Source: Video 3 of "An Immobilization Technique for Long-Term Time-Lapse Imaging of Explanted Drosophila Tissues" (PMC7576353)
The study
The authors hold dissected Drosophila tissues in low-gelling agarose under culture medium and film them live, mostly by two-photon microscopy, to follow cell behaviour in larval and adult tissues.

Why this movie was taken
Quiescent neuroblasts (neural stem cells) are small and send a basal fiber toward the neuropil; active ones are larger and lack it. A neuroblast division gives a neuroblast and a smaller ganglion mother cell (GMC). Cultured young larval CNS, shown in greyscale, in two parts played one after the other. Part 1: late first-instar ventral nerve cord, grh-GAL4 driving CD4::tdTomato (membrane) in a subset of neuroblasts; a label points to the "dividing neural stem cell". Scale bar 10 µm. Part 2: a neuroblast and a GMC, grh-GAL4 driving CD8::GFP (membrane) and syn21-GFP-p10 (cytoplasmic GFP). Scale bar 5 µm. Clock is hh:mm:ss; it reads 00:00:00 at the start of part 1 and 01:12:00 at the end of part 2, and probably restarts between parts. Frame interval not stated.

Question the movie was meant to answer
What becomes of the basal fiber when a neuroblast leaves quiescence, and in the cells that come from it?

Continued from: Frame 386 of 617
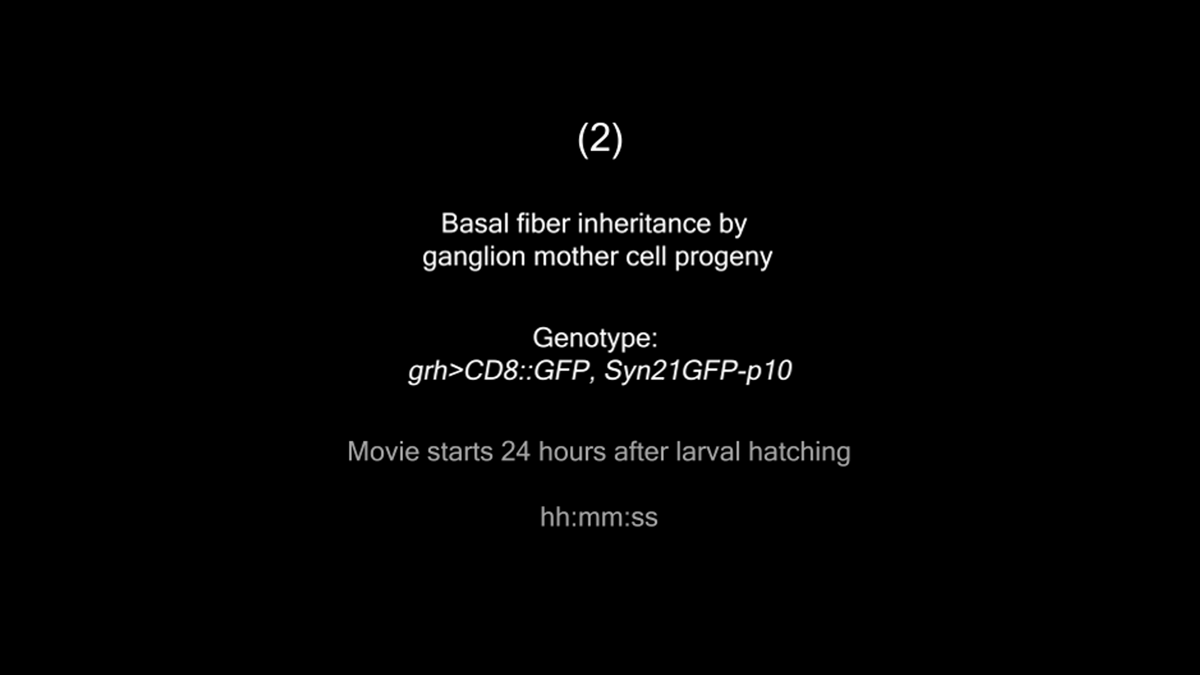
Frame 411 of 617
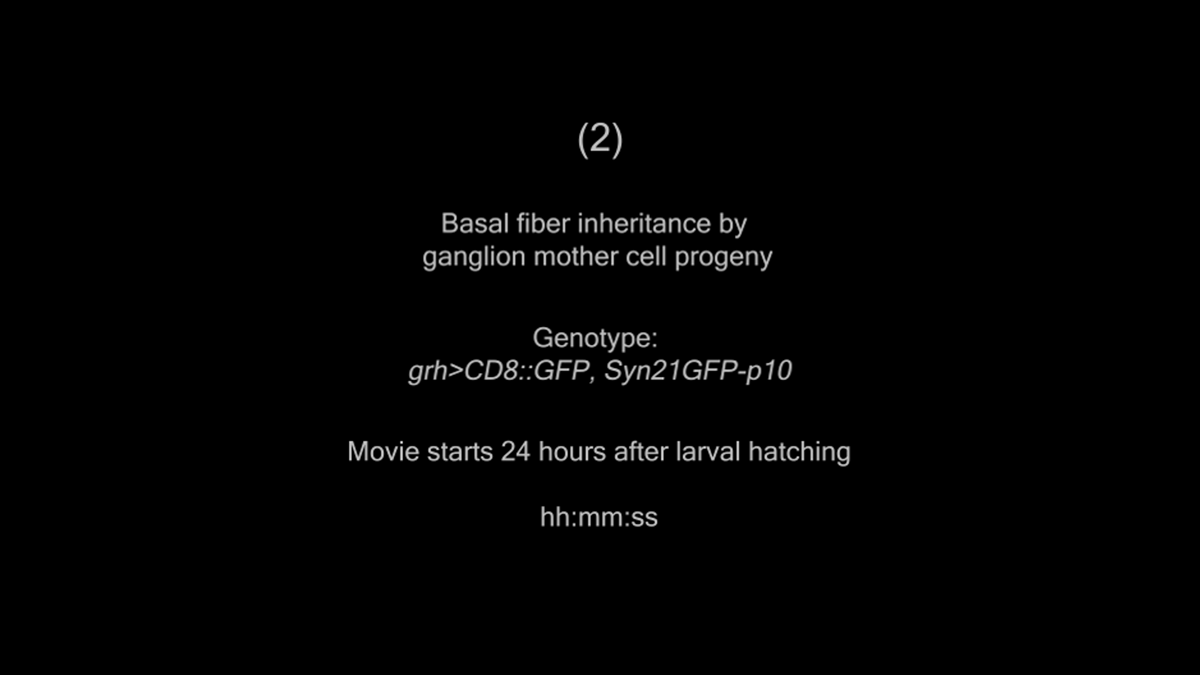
No cells are visible yet: the part 2 title card has finished appearing and is now fading out, so no biological time has passed and the claim that GMC progeny inherit the fiber is still untested. The card adds nothing beyond the stage and genotype already noted.

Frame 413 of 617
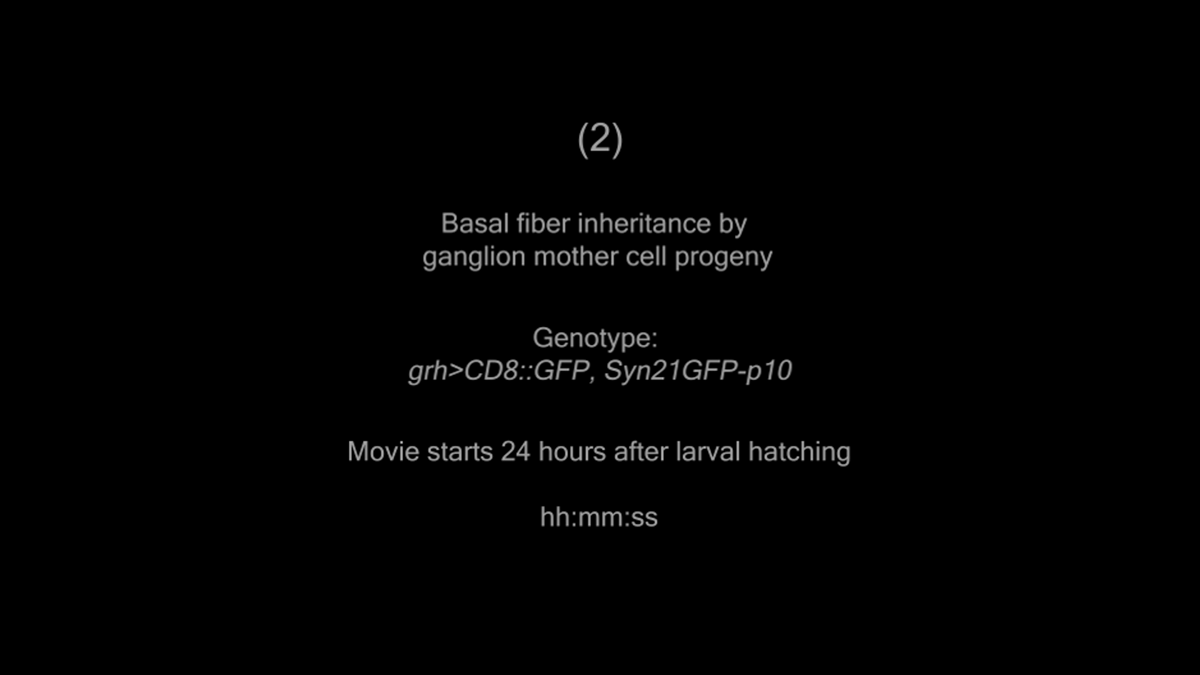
No cells are visible yet: the part 2 title card is only fading further, with its wording unchanged, so no biological time has passed. Whether a GMC's progeny inherit the fiber is still untested, and the dimming says nothing about GFP levels in the cells to come.

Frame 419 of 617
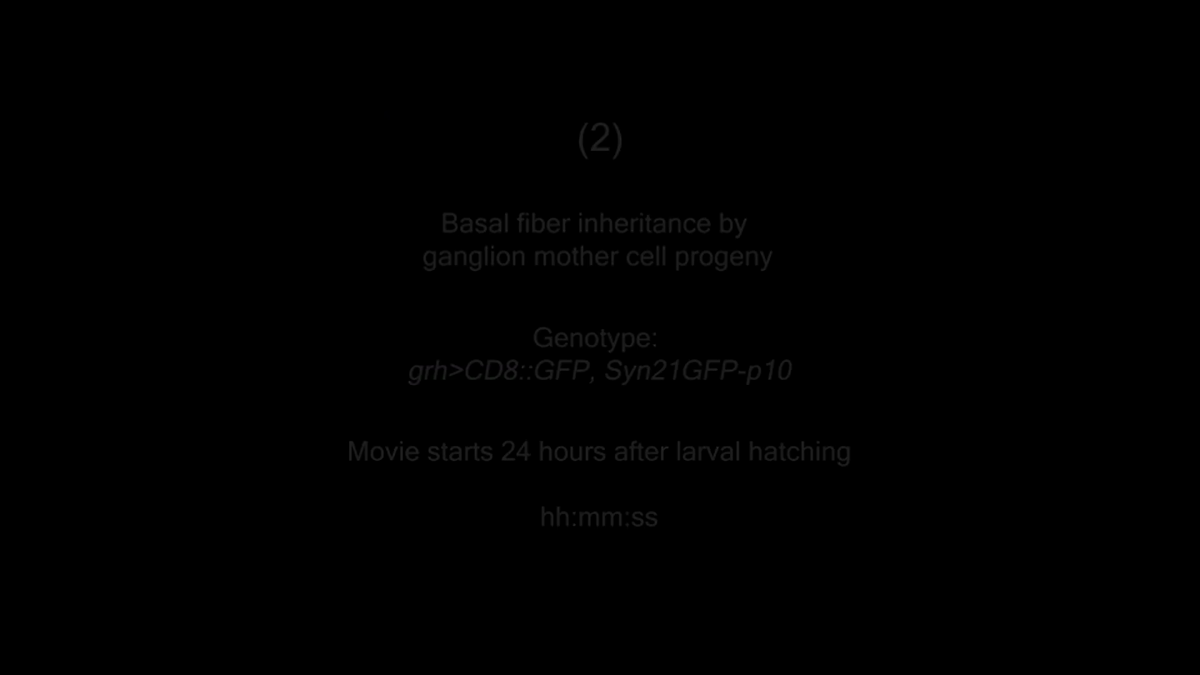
No cells are visible yet: the part 2 title card has faded almost to black with its wording unchanged, so no biological time has passed. The neuroblast–GMC pair has still to appear, and whether one of the GMC's progeny inherits the basal fiber remains untested.

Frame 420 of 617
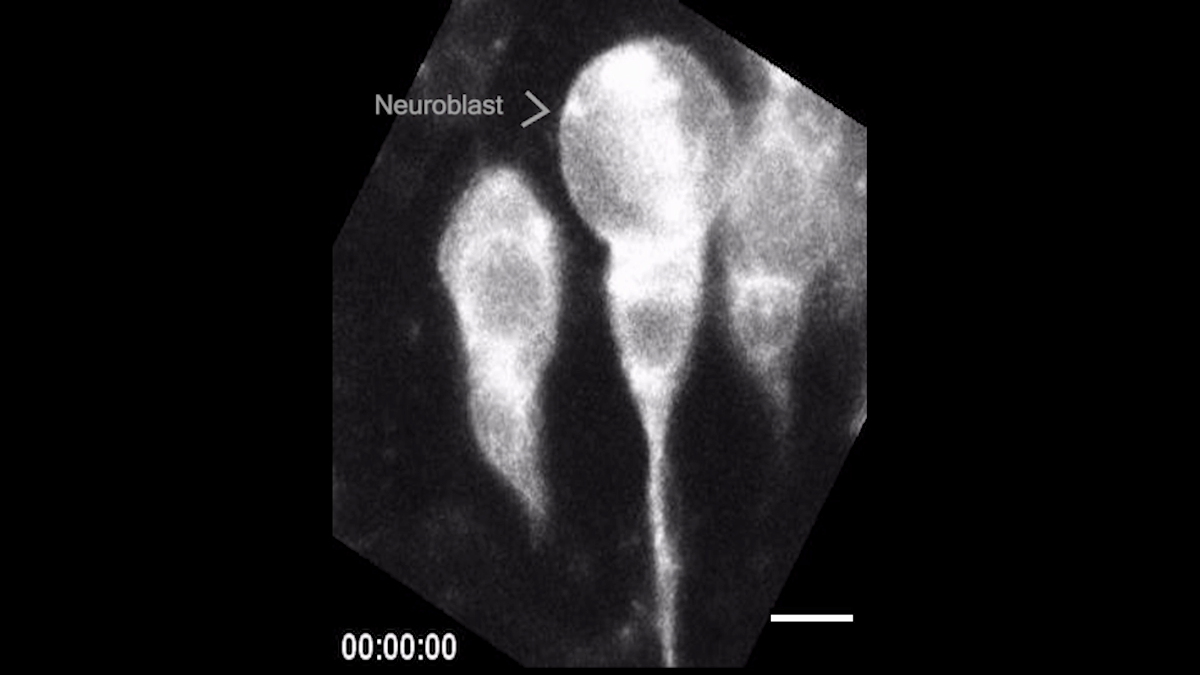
The GMC in part 2 already holds the basal fiber before any division of its own, the starting condition this test needed. The clock has restarted, so this is a separate sequence. Beneath a neuroblast about 10 µm wide and 12 µm long sits a cell under 6 µm wide, which tapers into a fiber running at least 15 µm and out of view. GFP continues along it, so the fiber probably remains open to the GMC body, although CD8::GFP in its membrane would also light it.

A dim oval of 3–4 µm in the GMC is probably its interphase nucleus, so it has not yet visibly entered mitosis. The neuroblast bears no separate fiber, as in part 1, but saturated signal at their junction hides whether the two cells are fully separated. To one side, a larger cell abuts a smaller tapering one across a bright boundary, probably another neuroblast–GMC pair, suggesting this arrangement is not unique. The inheriting division itself was not filmed here.

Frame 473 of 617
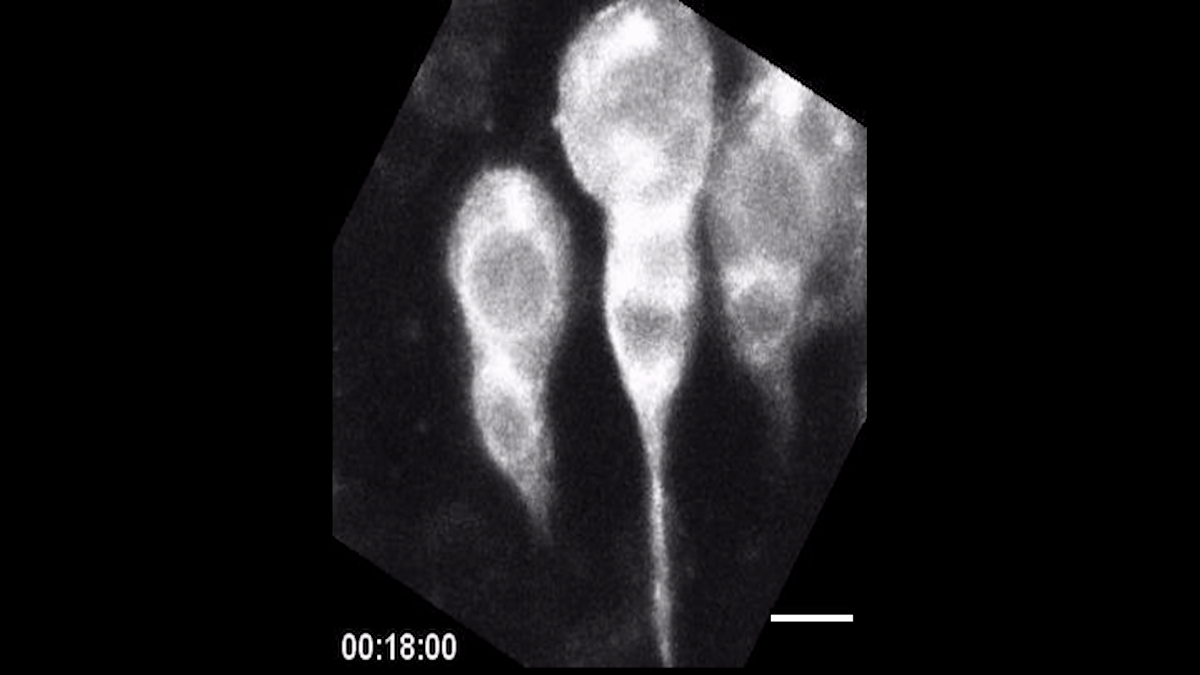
The neuroblast has probably just divided again, placing a new, fiberless GMC between itself and the GMC holding the fiber. At 0 minutes it shows no clear nucleus, only a bright axial band that may be membrane around a spindle. At 2 minutes it is pear-shaped and lengthened. By 4 minutes its base has pinched from about 6 µm to about 3.5 µm across, and it has rounded up and shifted apically, as expected of a furrow closing. The compartment below the pinch holds a small dim oval, clearest from 6 minutes and probably a re-forming nucleus. By 10–12 minutes the neck has broadened to about 5 µm, as after mitotic rounding relaxes, and a larger dim oval in the neuroblast suggests its own interphase nucleus has re-formed. The small oval is faintly present by 2 minutes, so an older GMC lying there remains possible.

The first GMC keeps its nucleus in place throughout and still tapers into the fiber, so it has not divided. The two nuclei in the column are therefore unlikely to be its daughters, and inheritance by GMC progeny remains untested. On the other side, a tapering structure now shows two nucleus-sized ovals, probably another neuroblast–GMC pair.

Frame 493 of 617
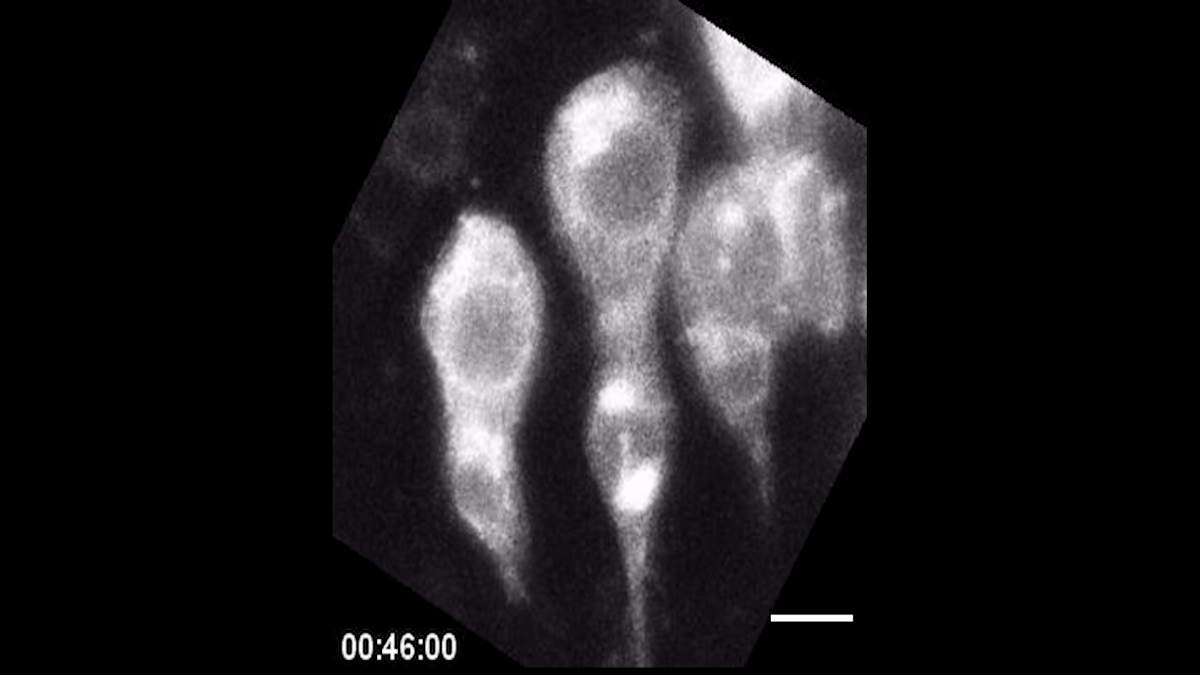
The fiber-bearing GMC now appears to be entering mitosis with its fiber still attached, so the test of inheritance by its progeny has begun. Until 34 minutes it kept a dim nucleus about 3 µm wide. At 38 minutes bright membrane gathers at its basal end, with a smaller spot apically, and by 46 minutes both clumps are large, the dim zone is about 4.5 µm wide and the body is rounder. This fits prophase or early mitosis, with internal membranes probably gathering around separating centrosomes at the apical and basal ends. In other work, the endoplasmic reticulum of fly neuroblasts is drawn to the centrosomes early in mitosis (PMC4554919), so endoplasmic reticulum is one candidate, as are Golgi and endosomes. A thin streak rising from the basal clump, seen from 40 minutes, may be membrane indenting the nucleus or lying along a spindle, though an early boundary between daughters cannot be excluded.

Neighbouring neuroblast–GMC pairs drift with it but keep their nuclei, so focus alone is unlikely to explain this.

Above it, the compartment thought to be the neuroblast's newer GMC is still marked off by a bright band at each end at 34 minutes. By 46 minutes its small oval has faded and it merges into a dim neck, so it is probably leaving the focal plane and its identity remains uncertain.

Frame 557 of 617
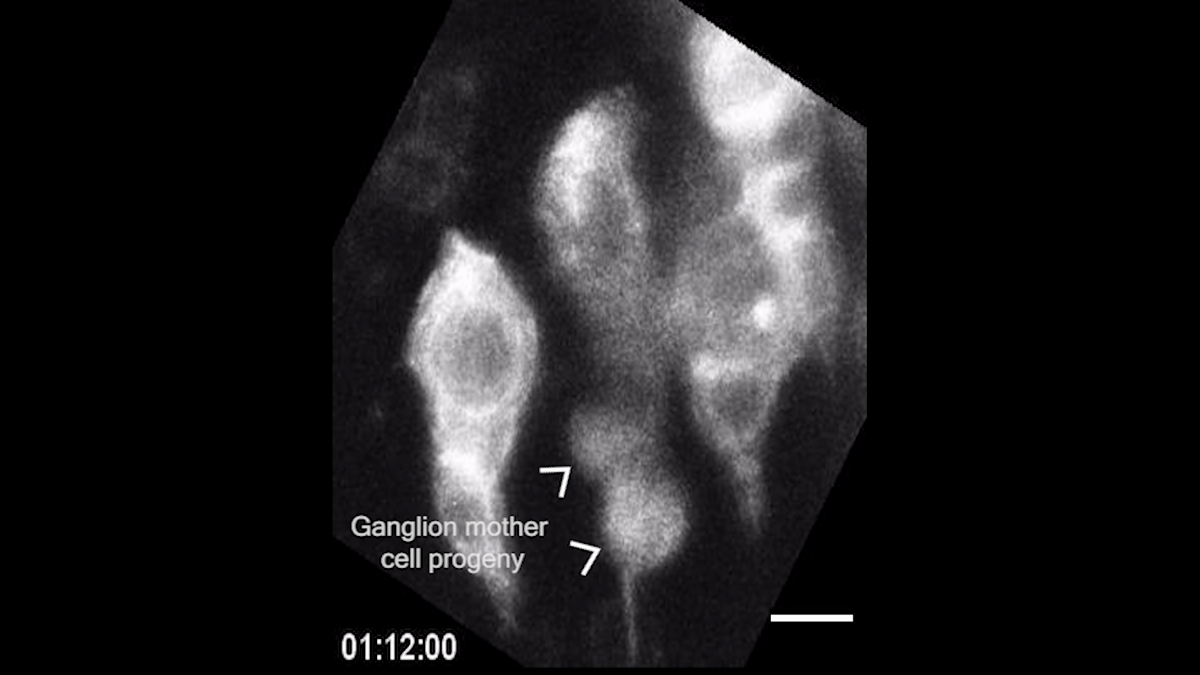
The GMC divides with its basal fiber still in place, and only the basal daughter bears it afterwards. By 56 minutes the GMC's dim nucleus has gone and GFP fills a compact body, as expected after nuclear-envelope breakdown. The authors say the GMC moves basally before dividing; here mainly its apical edge draws down, by roughly 4 µm including some shared drift, so mitotic rounding against the anchored fiber may explain much of this.

It is still one rounded body about 6–7 µm across at 62–64 minutes. By 68 minutes it has stretched to about 10 µm, with a waist near 5 µm between two lobes, and the fiber leaves the basal lobe abruptly, without the former taper. The waist narrows to about 4 µm at 70 minutes, and by 72 minutes two cells are outlined, a dimmer apical one about 4.5 µm wide and a basal one about 5 µm wide. This is the lengthening and furrowing of anaphase and cytokinesis. Neighbouring cells keep the same outlines and nuclei between 64 and 68 minutes, so refocusing onto an older cell is unlikely.

The division axis lies roughly 25–35° off the apico-basal line. The furrow still formed apical to the fiber's base, so one daughter received the fiber without retraction. Abscission is unresolved, and reuse of the fiber as a neurite remains untested.

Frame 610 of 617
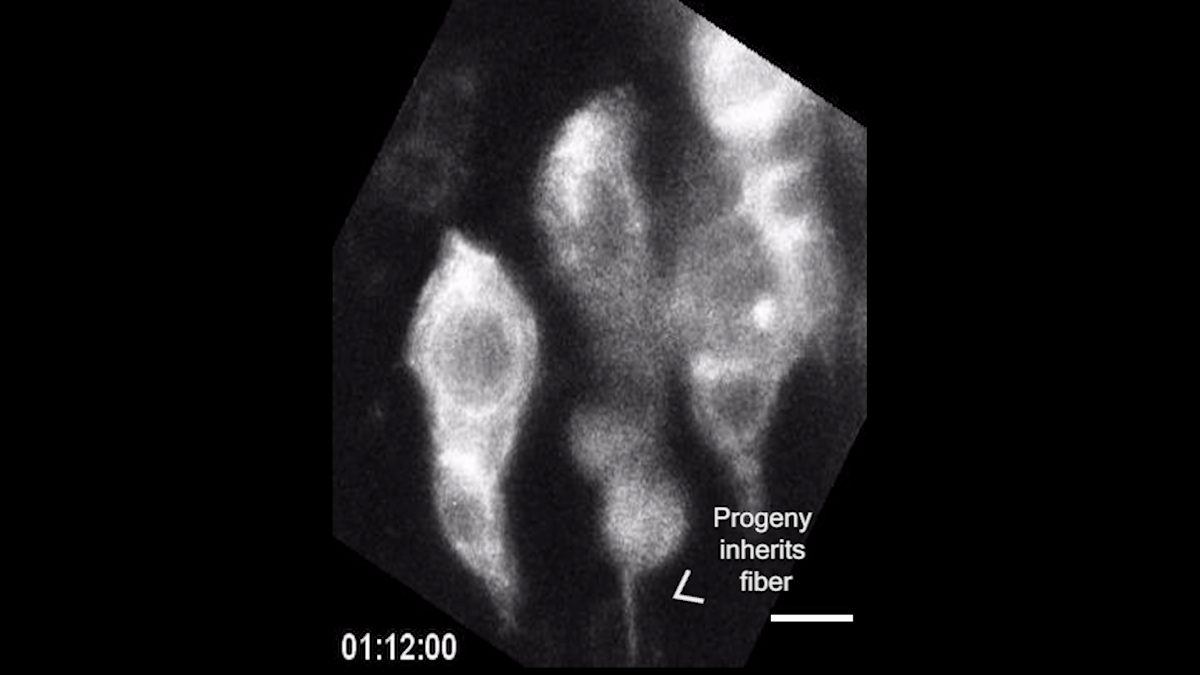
The two GMC daughters and the inherited fiber are unchanged: the clock stays at 72 minutes on one held image, so no biological time passes. The authors' new label, "Progeny inherits fiber", gives their reading without adding evidence.

The held image does offer one further clue. Neither daughter shows a distinct dim nucleus, whereas the neighbouring neuroblast and both neighbouring tapered cells, probably GMCs, do. That fits daughters just out of mitosis whose nuclei have not yet visibly re-formed, as expected only about 4 minutes after the furrow appeared, although blur could also hide a nucleus in the upper one. GFP runs from the basal daughter about 5 µm along the fiber to the edge of view, with none seen leaving its sibling. No clear gap separates the daughters, so abscission is unproven.

Together, the two parts support the fiber passing from neuroblast to GMC to one GMC daughter by furrow placement, not retraction. That daughter's fate, and whether the fiber becomes a neurite, remain untested.

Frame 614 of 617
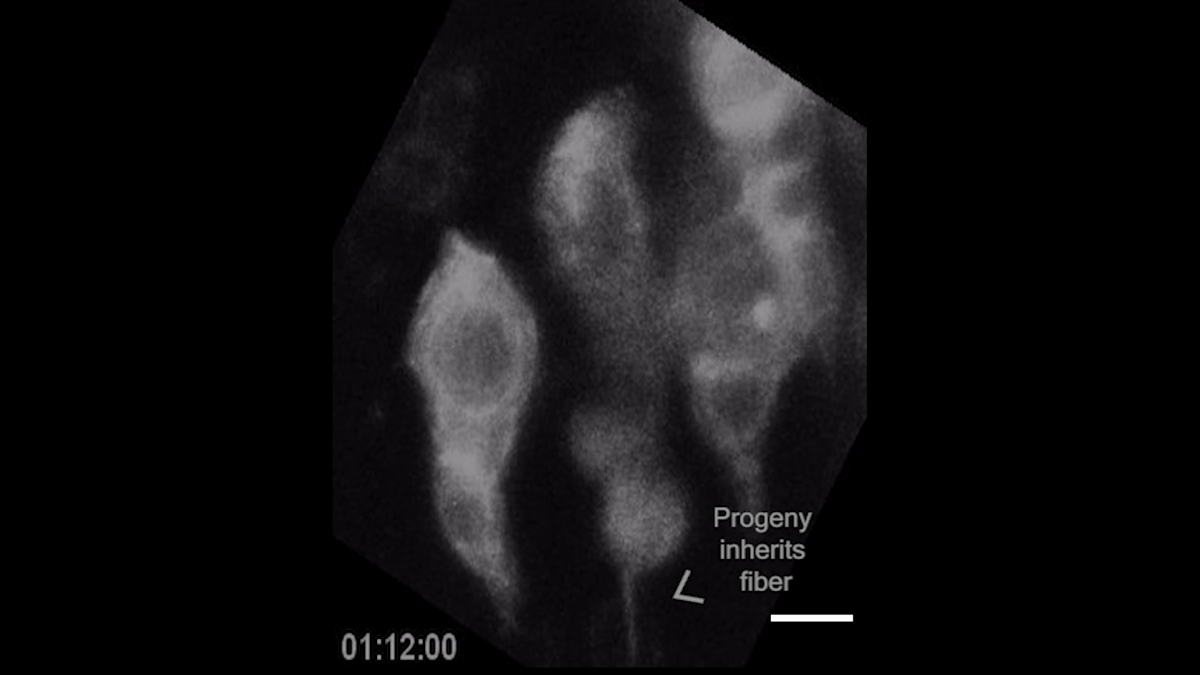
The two GMC daughters and the fiber have not changed: the clock stays at 72 minutes on the same held image, and cells and lettering dim together, so this is an edited fade-out and not loss of GFP or withdrawal of the fiber. No biological time has passed.

Part 2 therefore ends with the fiber still joined to the basal daughter and none visible on its sibling, about 8 minutes after the GMC was last seen as one body and 4 minutes after its furrow appeared. That is long enough to show the fiber outlasting furrowing, but too short to show whether it is kept, retracted later or built into an axon. In other work, newborn GMC progeny take hours to differentiate, so settling this would need longer filming with a neuronal marker. Because the two parts follow different lineages, the full route from neuroblast to GMC to one daughter is inferred by joining them, not seen in a single cell.

